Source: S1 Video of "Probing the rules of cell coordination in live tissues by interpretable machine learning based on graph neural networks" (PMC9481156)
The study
The authors track cells in the basal layer of homeostatic mouse epidermis (hind paw and ear) and train graph neural networks (GNNs) to predict what each cell does between one time frame and the next: divide, delaminate (leave the basal layer upwards) or neither.

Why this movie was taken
It shows the workflow in three side-by-side panels of the same field. Left, live image: nuclei blue, membranes red. Centre, graph from segmentation and tracking: lines join touching cells; dots give cell behaviour (dark red, division; dark blue, delamination; yellow, no behaviour). Right, prediction by a GNN given cell area and a G1-phase reporter signal: cells filled with colour are those predicted correctly. The clock runs from 0.0 to 5.0 days. The skin region is not stated; hind paw (imaged every 12 h) is likely because G1 signal is used. No genetic or drug treatment is mentioned. No scale bar.

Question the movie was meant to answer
What do the basal cells and their neighbours do over time, and for which cells does the prediction match?

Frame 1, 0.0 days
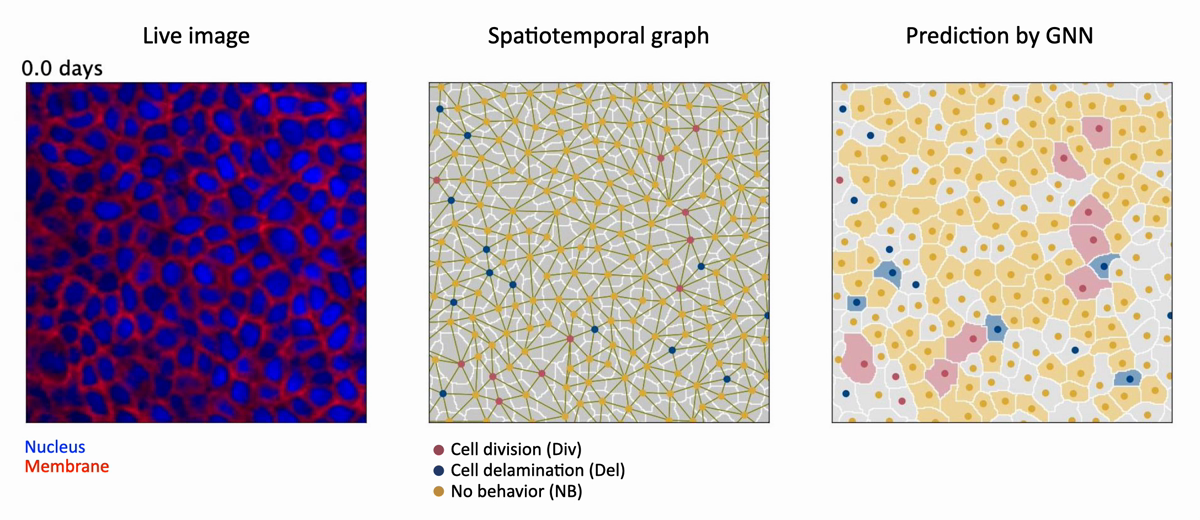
The basal layer is the proliferative floor of the epidermis: keratinocytes sit on the basement membrane, divide there, and replace neighbours that detach and move up to differentiate. Here they form a closed sheet of about 190 cells, each nucleus ringed by membrane shared with the cells around it, with no gaps. In homeostasis, divisions must on average balance delaminations. Earlier live imaging of mouse skin found that basal divisions tend to follow the net loss of a neighbour, and that a delaminating cell shrinks its footprint over about 36 hours (PMC9729105). The experiment asks how much of a cell's next step can be read from its own state and its neighbours', here from area and G1 signal.

At day 0 most cells are marked as doing neither in the coming interval; 11 will divide and 13 will leave, so the sheet is near balance. Future dividers are broad (median area about 1.2 times that of quiet cells), as expected of cells that have grown through G1 and probably entered S/G2, while several future leavers have small basal areas. One leaver is wedged between dividers, but a single frame cannot show which event drives which. The model matches 8 dividers but only 5 leavers, the smaller ones, so delamination may be less legible from these features until a cell has shrunk; cells at the field edge also have incomplete neighbourhoods.

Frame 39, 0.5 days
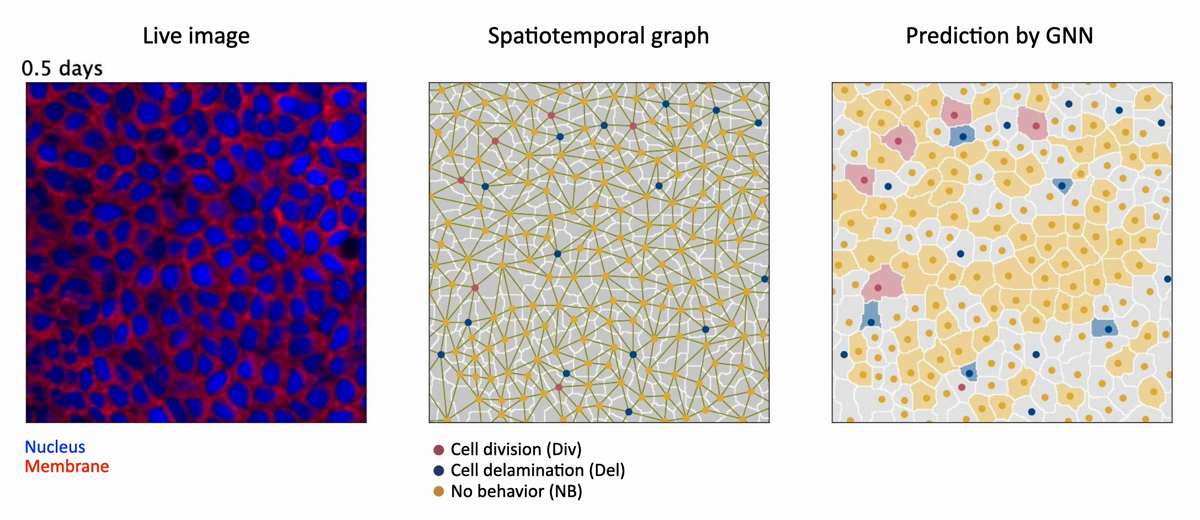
Divisions called at day 0 have now happened, and the sheet has absorbed them without losing continuity. Where one of the largest nuclei sat, among the cluster of predicted dividers, two smaller nuclei lie side by side, as expected of daughters sharing the mother's footprint. A small, faint nucleus marked to leave beside that cluster can no longer be made out, and membranes of its neighbours meet there, so it has probably delaminated.

For the next half day the balance tips toward loss: about 15 cells are marked to leave and only 6 to divide. Homeostatic balance need not hold in each interval of a small patch. Several coming divisions lie on the side where leavers were concentrated at day 0, and some new leavers sit near earlier dividers. This local exchange fits neighbour compensation, though it could be chance. The model again matches most dividers (5 of 6) but only a third of leavers, supporting the earlier suggestion that delamination is harder to read.

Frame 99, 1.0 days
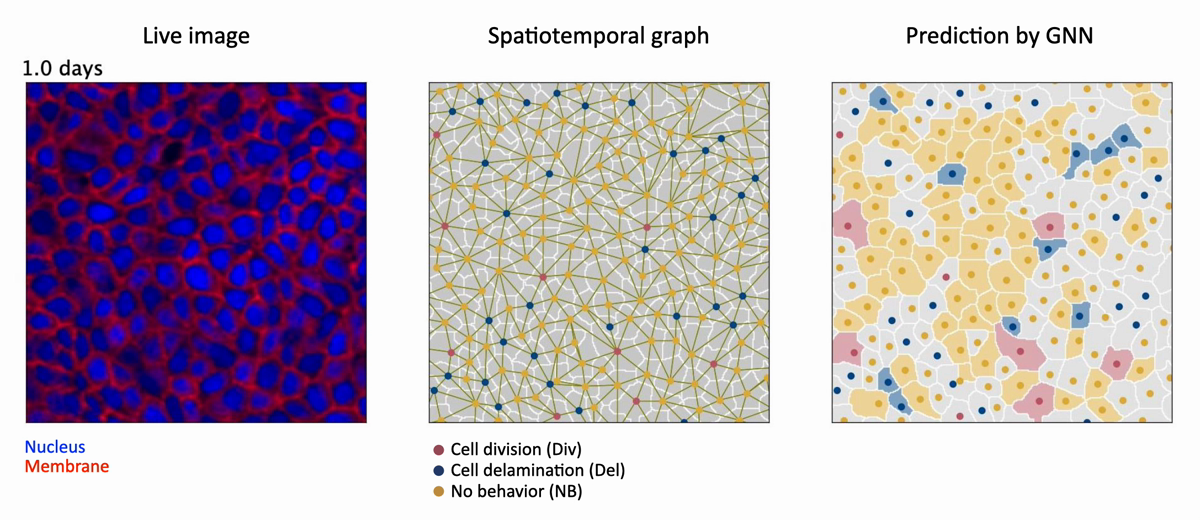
The sheet has completed more divisions while staying continuous. Near the upper margin, two broad nuclei marked to divide at 0.5 days have each given way to what look like two smaller ones, probably daughters. Losses have begun to thin the layer, from 188 cells at the start to 174 now, and several cells look broader, perhaps spreading into space freed by leavers.

The coming half day tips further toward loss: about 31 cells are marked to leave against 9 to divide. Leavers are many along the upper margin near recent dividers and toward one lower corner, but with so many calls they touch one another no more often than chance placement would give, so local crowding is not needed to explain where they fall. Some calls at the field edge could instead be lost tracks. If the losses are real, compensation should bring later growth and division.

The model matches 6 of 9 dividers but still only about a third of leavers, including three neighbouring ones. The leavers it finds are small, while those it misses are as broad as quiet cells; many cells may therefore be called to leave before their footprint has shrunk. One large, bright central nucleus has stayed undivided since 0.5 days and is marked for no behaviour, so size alone does not set division timing.

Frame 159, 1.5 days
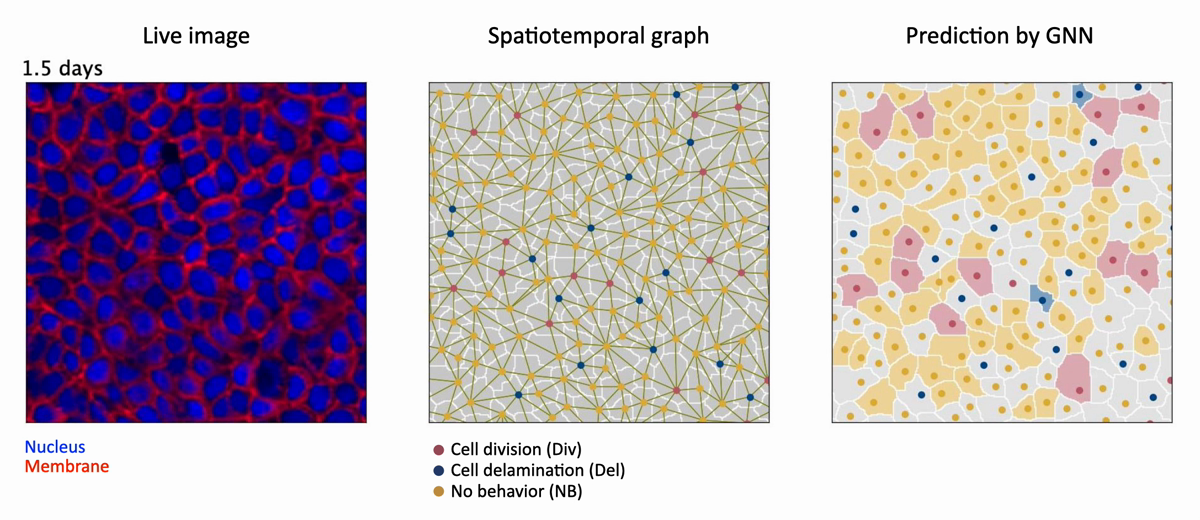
The basal sheet is now swinging back toward replacement: 15 cells are marked to divide in the next half day against 16 to leave, after the earlier excess of losses. Those losses have thinned it: about 157 cells now cover the field where 174 did at 1.0 days, and the median cell is about a tenth broader, especially along the upper margin, so survivors have spread into freed space without breaking the sheet. Three coming dividers surround the site where three neighbouring leavers were marked at 1.0 days, as loss-then-growth compensation would predict. Across the whole sheet, however, dividers are not yet closer to the half-day-old exit sites than chance, and the lower corner that lost many cells shows no burst of division. Any compensation is therefore incomplete or slower than half a day.

The large central nucleus that sat undivided is still there and is now marked to divide, alongside a broad neighbour. Growth seems to prepare cells for division, while another cue probably sets the moment. The model matches 13 dividers, including that neighbour but not this cell, and only two leavers. Area and G1 signal evidently report cell-cycle progress far better than commitment to exit.

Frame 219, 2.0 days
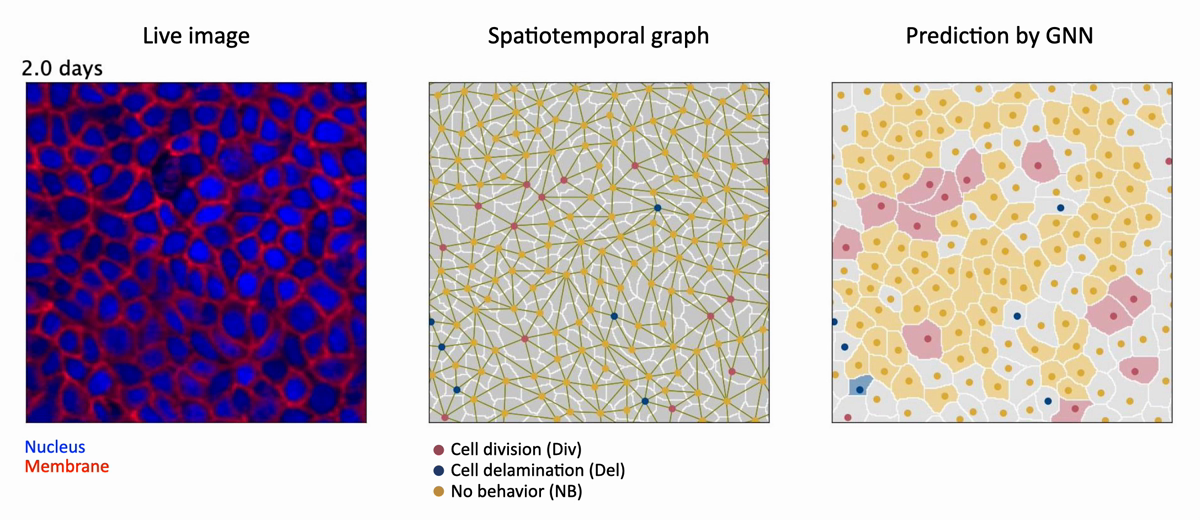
The basal layer has moved from near balance into net replacement: 14 cells are marked to divide in the next half day, and only 6 to leave. It is still sparse, with about 155 cells. The large central cell that had waited since 0.5 days has apparently divided at last, since two narrow nuclei now lie side by side in its place, and its broad neighbour has done the same. This supports growth and mitotic entry being separately timed.

At least two coming dividers border the place where a pair of leavers was marked at 1.5 days, again fitting loss-then-growth compensation. Sheet-wide, dividers touch exit sites marked a whole day earlier somewhat more than expected (11 contacts against about 7), a weak trend in the same direction. The larger group of dividers could also reflect shared cell-cycle timing. The upper margin, where several cells were due to divide, is now quiet, as expected if daughters are back in G1.

One broad, rounded nucleus marked to divide looks mottled, perhaps from condensing chromatin. A division call also lies at the edge of a dark pocket that has persisted since about 0.5 days and now looks larger and grainy; its identity is unclear. By contrast, a large dark-centred cell called to divide at 1.5 days has given way to two nuclei, so darkness alone does not mean a dying cell. The model matches 12 dividers, missing two at the field edge, but just one leaver.

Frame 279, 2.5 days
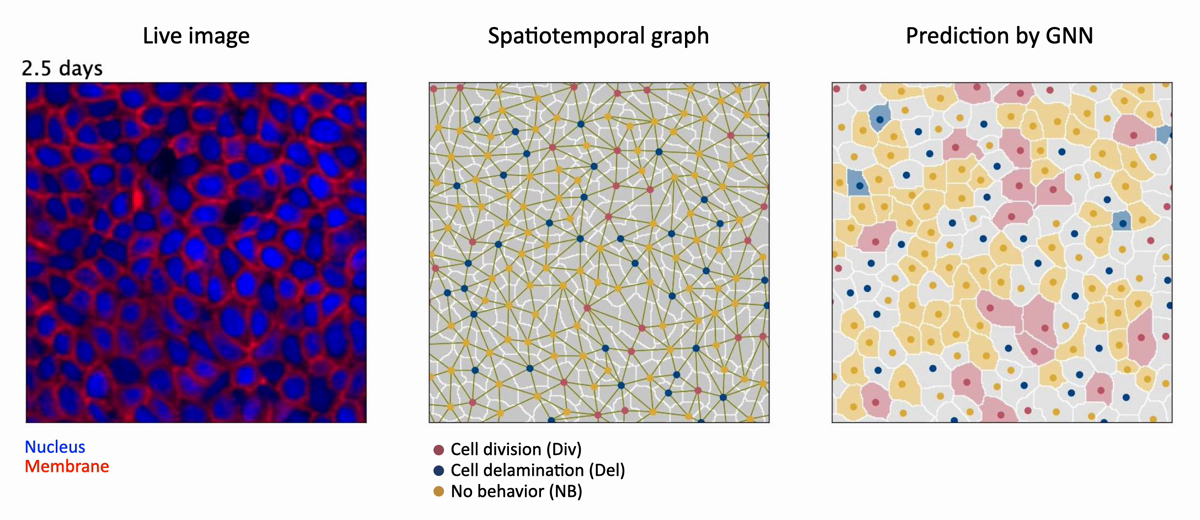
The basal layer has gone from quiet into high turnover: about 25 cells are marked to divide in the coming half day and roughly 35 to leave, against 14 and 6 at 2.0 days. Leavers are scattered through the whole sheet and are mostly of ordinary size. Crowding is an unlikely trigger, because the layer is still sparse: about 161 cells, well below the starting 188. So abrupt a jump could include lost tracks, or many cells may have reached the end of differentiation together. Dividers along the upper margin, where many losses were marked at 1.0 days, could be delayed compensation.

Divisions called earlier appear complete. The mottled nucleus has given way to two small ones, supporting mitotic condensation, and the upper-left cluster of dividers now holds smaller nuclei. The two narrow nuclei of the central pair are both marked for no behaviour, as expected of recent daughters. The dark pocket persists; the divider called at its edge is now outlined as two cells, but their nuclei are too dim to confirm a division. A second pocket has appeared where a flattened cell was marked to leave at 2.0 days, so this one may be the space of a departing keratinocyte.

The model matches about 17 dividers, missing mainly edge cells, but only four leavers.

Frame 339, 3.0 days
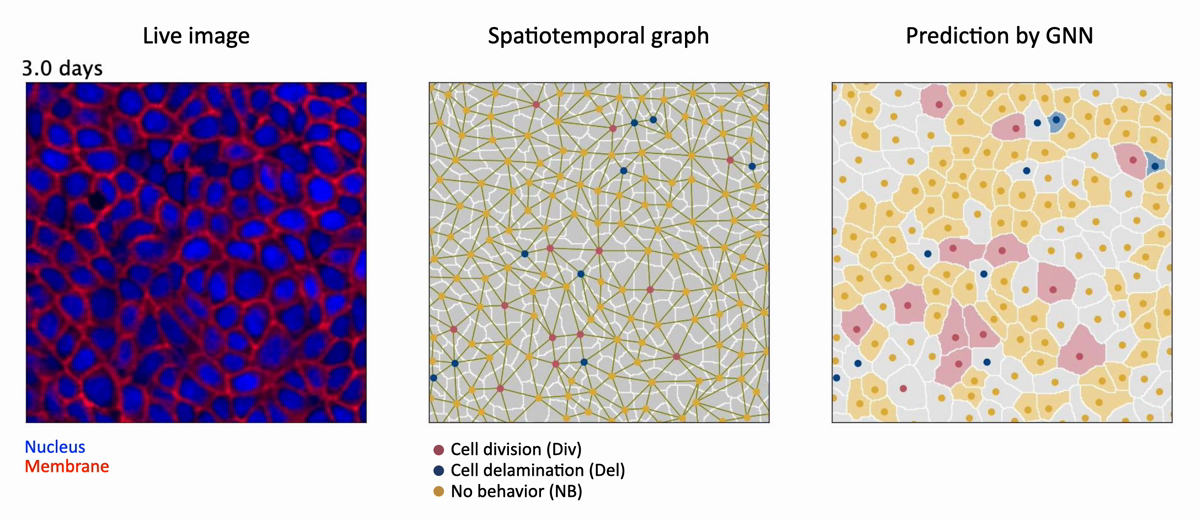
The basal sheet has come through its high turnover into a calm interval: 13 cells are marked to divide in the next half day and 9 to leave. The roughly 35 exits called at 2.5 days look largely real: their sites no longer hold a nucleus, whereas quiet cells are still found close to where they were. The sheet has neither gaps nor marked thinning because 25 divisions offset most of the loss; the cell count falls only from about 161 to 154, as the two sets of calls predict. Cell outlines changed more than in any earlier half day, as so many exits and divisions would make them do. The earlier central pair can still be recognised, undivided and quiet, and an elongated pair below it has replaced a cell that was called to divide.

Division readiness still shows in the nucleus. A large round central nucleus is called to divide, as is a broad, dim, mottled one that may be condensing its chromatin. Small nuclei marked to leave are squeezed beside two broad central dividers, which would fit crowding by growing neighbours, but growth into space being vacated is equally possible.

The model matches 12 of 13 dividers and only two leavers.

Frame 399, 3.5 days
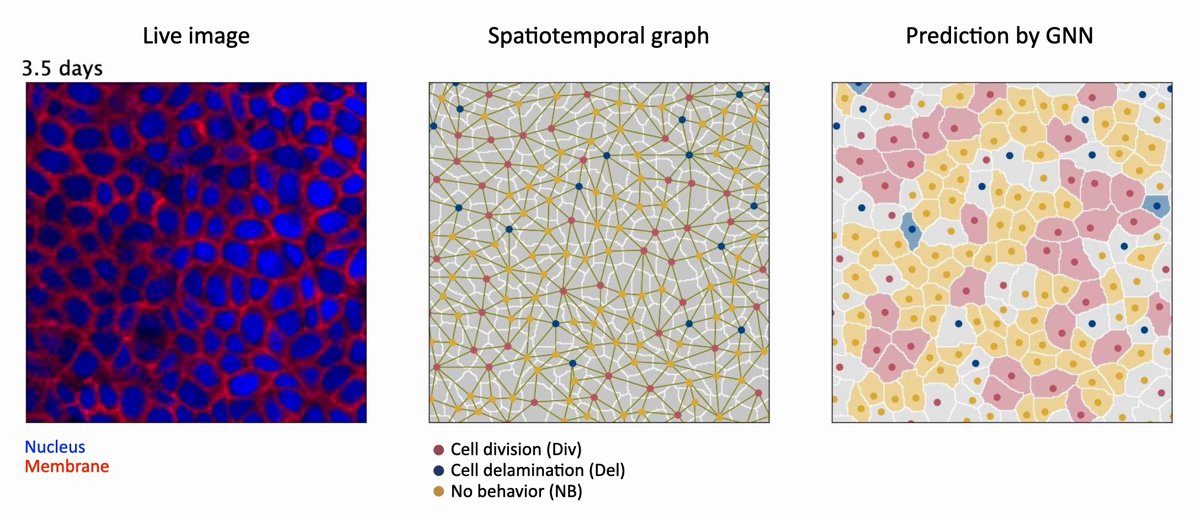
The basal layer is entering its largest wave of division calls so far: about 43 cells are marked to divide in the coming half day and 17 to leave. The calls spread across the sheet, with a chain of adjoining dividers on the brighter side, so many cells seem ready together. The layer has been sparse since 1.5 days (about 155 cells against 188 at the start), and these dividers touch the exit sites marked at 2.5 days about 45% more often than chance placement would give. That is good support for loss-then-growth compensation with a delay of about a day. Day-night gating, known in mouse epidermis (PMC10128966), may help synchronise it, but the first day's counts do not fit a simple alternation.

Divisions called at 3.0 days show clearly. The large round central nucleus has become two narrow ones sharing its footprint, and another broad divider nearby also appears paired. These daughters are marked for no behaviour, as expected early in G1. A previously dark round gap has closed, while a called divider elsewhere is now dark and blurred, its outcome unresolved.

The model matches roughly three-quarters of dividers but only three leavers. About two-thirds of the new dividers that were quiet at 3.0 days were cells it had failed to match as quiet, against about one in seven of those that stay quiet, so it had probably read their readiness half a day early.

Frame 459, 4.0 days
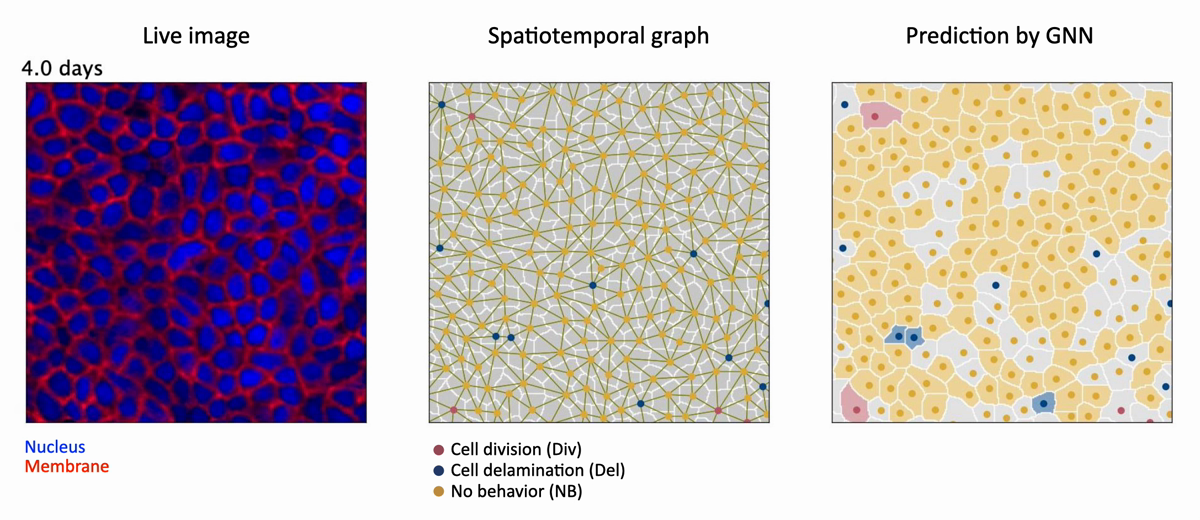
The basal sheet has completed much of its division wave and is now quiet: only about four cells are marked to divide in the next half day and about 10 to leave. The wave has largely refilled the layer, from about 156 cells to 181, close to the 188 at the start. On the brighter side, the broad nuclei of the divider chain have given way to more numerous, smaller ones. Most cells are marked for no behaviour, and many are probably daughters back in G1. Since day 1, intervals starting at the half-day have tended to hold more divisions, so day-night gating looks more plausible, though depletion of ready cells, or a sheet that has recovered its density, would also produce this lull.

The dark, blurred cell was marked to leave at 3.5 days, and small nuclei now occupy its place, which fits delamination and closure by neighbours. Where a pair of fresh central daughters lay at 3.5 days, one long, bean-shaped nucleus now spans both positions with about as much nuclear signal as the two together; it may be a binucleate cell or two nuclei pressed together. Two adjoining leavers near earlier dividers could be sisters, but their lineage is unclear.

The model matches most quiet cells, two dividers and three leavers, including that pair. Unmatched patches of quiet cells suggest that it expected some of them to act.

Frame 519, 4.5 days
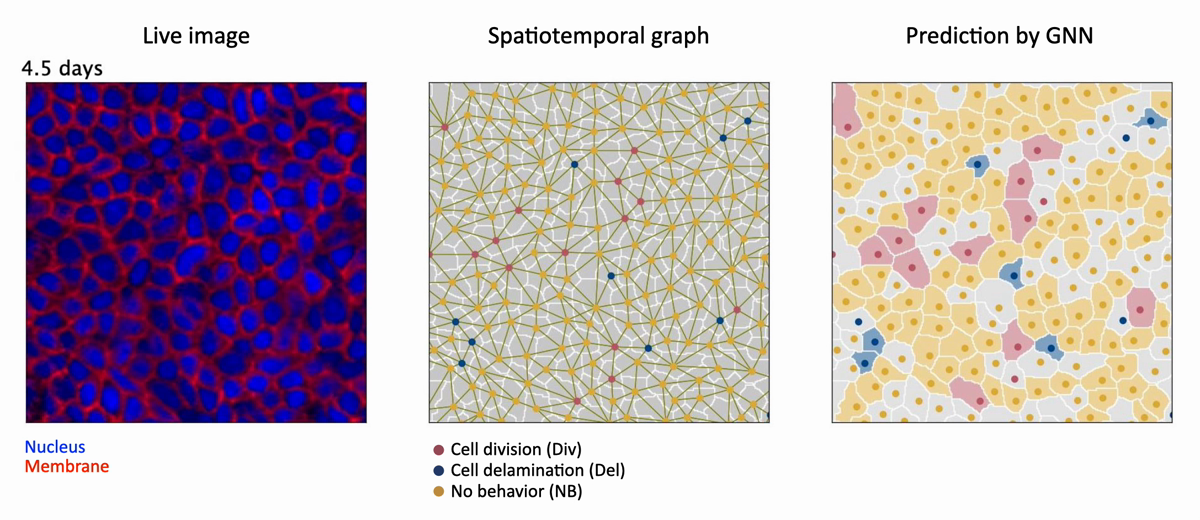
The basal sheet is leaving its lull with a modest return to replacement: about 15 cells are marked to divide in the next half day and 10 to leave, against four and 10 at 4.0 days. Since day 1, every half-day interval has held more division calls than the whole-day interval before it. This strengthens the day-night gating idea, although staggered maturation of cells skipped by the last wave could do the same.

Little turnover was called since 4.0 days, and the tissue remains continuous, with about 171 cells. The bean-shaped central nucleus persists in a single outlined cell and is still marked quiet, as a cell holding two recent daughter nuclei might be. The coming dividers come mostly from cells the model had correctly read as quiet at 4.0 days, so this time it gave no sign of reading their readiness half a day early.

Three leavers lie together beside the place of the earlier leaver pair. That pair's nuclei are no longer visible and its neighbours meet over the site, which fits delamination. The model matches 12 dividers and, unusually, six leavers; these are again small cells, so exit becomes legible once the footprint has shrunk.

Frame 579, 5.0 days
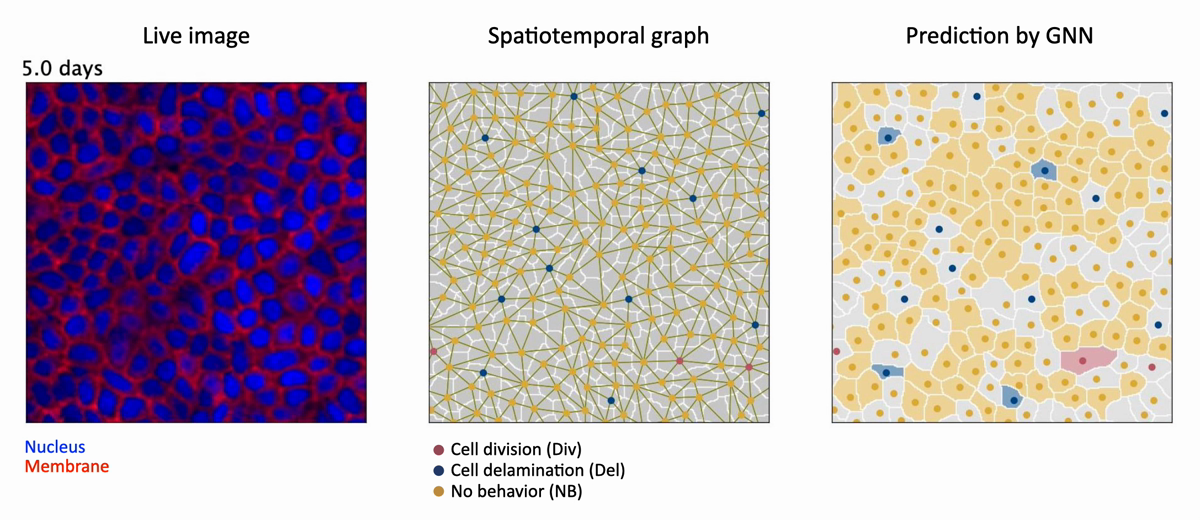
The basal sheet has finished its modest burst of division and is quiet again, with three cells marked to divide in the coming half day and about 12 to leave. The broad nuclei of the central divider column and the left-hand group have given way to smaller, more numerous ones, probably daughters back in G1, and the sheet now holds about 178 cells. The alternation of division calls since day 1 continues, fitting day-night gating, though depletion of ready cells could also explain this lull.

Several leavers lie in or beside these recently divided groups, including a small, dark, angular nucleus at the central column. Crowding could promote exit there, but leavers touch recent dividers little more often than chance (six contacts against about four), and these could instead be daughters already committed to differentiate.

The bean-shaped nucleus remains large, quiet and undivided, with unchanged nuclear signal since 4.0 days, so it is not visibly progressing; if it holds two daughter nuclei, its size says nothing about readiness. A broad, elongated one nearer the lower margin, quiet at 4.5 days, has enlarged and is now called to divide. The model matches that divider, misses two near the edges, and matches four leavers, so exit remains harder to read.

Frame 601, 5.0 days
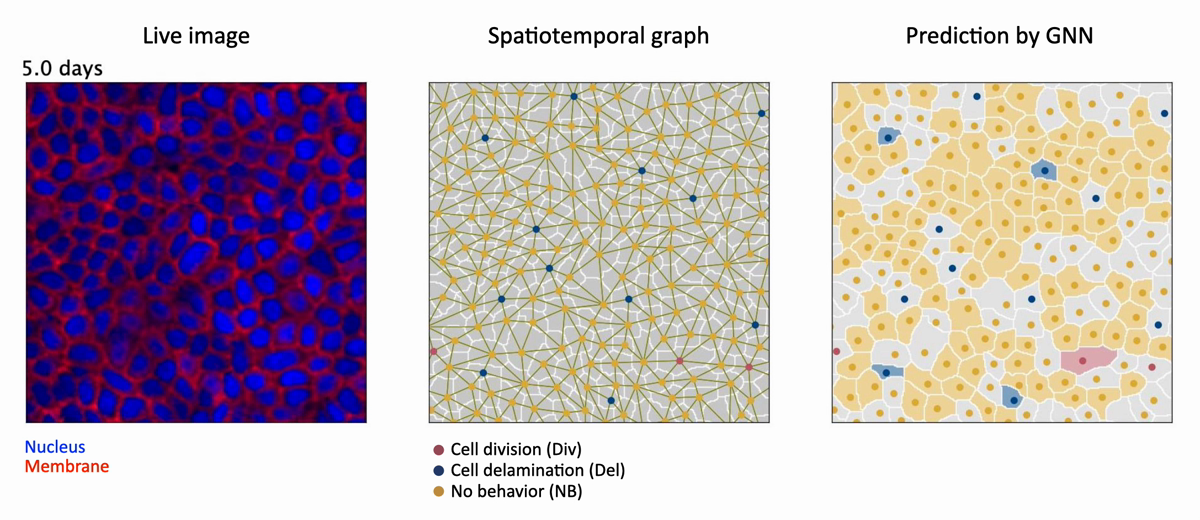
The basal sheet has not moved on: the clock still reads 5.0 days, and every nucleus, membrane and behaviour call is unchanged, so this is the same time point held on screen. It says nothing about whether the cells have paused. The three divisions and 12 exits called here, including division of the broad, elongated nucleus near the lower margin, are not seen to play out, and the bean-shaped nucleus's fate stays open.

Over the five days shown, the sheet stayed essentially continuous but its density swung: about 188 cells fell to 154–161 between 1.5 and 3.5 days and recovered to 178. Divisions and losses fell out of step from one interval to the next, yet summed to about 155 and 162, so balance holds over days rather than half-days. Dividers touched sites of cells marked to leave a day earlier about 40% more often than chance, which supports neighbour compensation, although day-night gating or shared cell-cycle timing could set when the waves came. The model matched about three-quarters of all dividers but only about a quarter of leavers, mostly small ones, suggesting that area and G1 signal capture cell-cycle progress and the last, shrunken stage of exit rather than the earlier commitment to it.

